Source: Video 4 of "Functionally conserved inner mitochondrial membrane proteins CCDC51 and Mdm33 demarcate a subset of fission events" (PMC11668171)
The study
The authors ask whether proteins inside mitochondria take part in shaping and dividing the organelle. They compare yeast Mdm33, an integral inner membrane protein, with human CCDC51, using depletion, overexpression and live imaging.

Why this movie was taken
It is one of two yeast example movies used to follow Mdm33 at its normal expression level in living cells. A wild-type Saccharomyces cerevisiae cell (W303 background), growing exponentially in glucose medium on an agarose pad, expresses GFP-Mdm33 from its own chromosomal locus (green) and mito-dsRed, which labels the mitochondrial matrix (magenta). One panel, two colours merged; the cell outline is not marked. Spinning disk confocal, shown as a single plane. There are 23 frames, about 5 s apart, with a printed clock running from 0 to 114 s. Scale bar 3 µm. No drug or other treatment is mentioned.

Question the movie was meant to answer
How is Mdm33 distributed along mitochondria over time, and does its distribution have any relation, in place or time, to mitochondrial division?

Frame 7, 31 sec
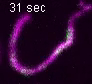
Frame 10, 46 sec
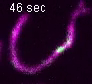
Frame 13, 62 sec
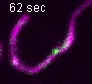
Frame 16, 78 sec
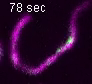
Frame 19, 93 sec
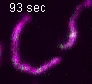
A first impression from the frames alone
Matrix signal drops reversibly beneath a compact Mdm33 focus without a cut through it. Frames: at 46-52 s Mdm33 compacts sharply and mito-dsRed weakens beneath it, most clearly at 52 s; Mdm33 again stands almost alone at 62 s, displaced sideways; by 67-72 s matrix fills the tubule under the focus while Mdm33 is still concentrated there. Inference: Mdm33 assemblies may pull inner membranes together or form a fold that briefly excludes matrix, so the inner compartment could narrow and reopen inside an uncut outer membrane. Tubule movement between the two exposures may explain part of it, especially at 62 s.

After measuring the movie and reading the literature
Mitochondrion dims once under Mdm33 before division
In one yeast cell the contents of a mitochondrion dimmed in a single frame under a bright spot of the inner-membrane protein Mdm33 and then refilled, but a faint notch stayed beside the spot and the mitochondrion was cut there about 36 seconds later; one such dip is no more than chance would give.

The first reader saw the matrix fade reversibly beneath a compact Mdm33 spot with no cut through it, and inferred that Mdm33 draws the inner membranes together inside an uncut outer membrane.

What is missing comes first. The mechanism needs an outer-membrane marker, simultaneous exposures and a change in Mdm33; the movie has none. The test I could run went against a special link: a deep dip under the spot occurs in 1 of 17 frames before division, while a random place on the same tubule would show 2.1 (P=0.90), or 0.42 on the arm alone (P=0.36). Before the cut, Mdm33 and matrix brightness rise together (r=0.63).

The fade itself is real in one frame. At 52 s the matrix under the spot is 0.57 of its flanks, after 1.02 or more in all ten earlier frames; a second method gives 0.69. At 46 s, with the spot already compact, nothing is lost. At 62 s the ratio is 0.71 and the sideways shift is within noise. Under the spot the matrix returns to 0.97-1.03 by 67-72 s. Green saturation and compression did not produce such a dip in simulation, and the channels are aligned to about 1 px along the tubule, although a slip confined to the spot is possible.

The refill is only half the story. A matrix minimum sits beside the spot in 7 of 7 frames from 52 to 83 s, against 1 of 10 before, and at 88 s the tubule separates there. The site was thus cut about 36 s after the dip. Persistence is not unique: two other dips lasted as long or nearly so without a cut, and this notch is shallow at 62-72 s (0.74-0.82 of the dimmer flank).

Ordinary narrowing at an Mdm33-marked division site is my best account, at about even odds; chance fluctuation or focus drift in one optical plane is close behind. The one other yeast movie, Video 5, shows a similar order, but its dip is 0.71 by one method and 0.87 by the other. Three CCDC51 movies show lower matrix at the green spot by a crude measure without a control.

Fig. 5A shows nearly pure green spots before two other separations without comment; its stills of this cell skip the dip. The nearest known result is reversible matrix constriction before division in neurons, PMC5472732; Mdm33 overexpression is known to make inner-membrane septa. What is left as new is a single-event record. Measuring matrix at the paper's 21 marked fissions, with an outer-membrane marker, would settle it.

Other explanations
1. Single-plane focus drift, undulation or unrelated matrix fluctuation meeting the focus by chance. About 35%. For: dip count under the focus equals or is below chance; a deeper dip (0.36) lies 23-24 px away in the same frame without a focus; some dips are broad, 552-618 nm, as defocus would give. Against: GFP stayed bright and compact in that frame and the dip was not broadened (325 nm); the notch persists to the cut.
2. Mdm33 itself pinches or folds the inner membranes reversibly inside an uncut outer membrane (first reader). About 10%. For: refill under the focus; Mdm33 overexpression makes septa even without Dnm1. Against: no dip at 46 s, positive GFP-matrix correlation, no enrichment over chance, cut at the neighbouring notch. Needed and unavailable: outer-membrane marker, simultaneous exposures, Mdm33 perturbation.
3. Movement between sequential exposures. About 3%. For: Methods passages do not state simultaneous acquisition. Against: perpendicular motion <=0.8 px and axial channel lag -1 px at frame 11; a local slip confined to the focus is not excluded.
4. Compression or green saturation hiding magenta. About 2%; simulation did not reproduce it.

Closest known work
Nearest, PMC5472732 (opened, passages): repetitive, reversible constriction of the matrix compartment (CoMIC), seen with DsRed-mito in neurons, independent of the outer membrane and linked to later division. Same: matrix narrowing that can reverse before division. Differs: neurons, calcium/Opa1; no Mdm33 or CCDC51 in the passages read.
PMC11668171 (opened): same movie; Mdm33 foci mark fission sites; matrix at foci not measured in what I read.
PMC4680886 (opened, passages): Mdm33 overexpression makes inner-membrane septa without Dnm1; matrix constriction and division still occur without Mdm33; proposes Mdm33 prepares the inner membrane.
PMC12215465 (opened, passages): stable Dnm1-dependent constrictions in respiring yeast, not visible by spinning disk.
PMC11423663 (abstract only).
Left as new: one frame-by-frame record of matrix dimming and refilling under a native-level Mdm33 focus with a notch beside it, in one event.

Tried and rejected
Weakening already at 46 s (ratio 1.02). Sideways displacement at 62 s (within noise). Enrichment of dips under the focus (random-site test P = 0.90 and 0.36). A rule that bright foci exclude matrix (correlation positive). Persistence as a unique sign of the cut site (dips at about 22 and 46 px persist too). Green saturation or chroma compression (negative simulation). Axial channel slip (lag -1 px with working control). Whole-field bleaching. Width as proof of constriction (overlapping widths).

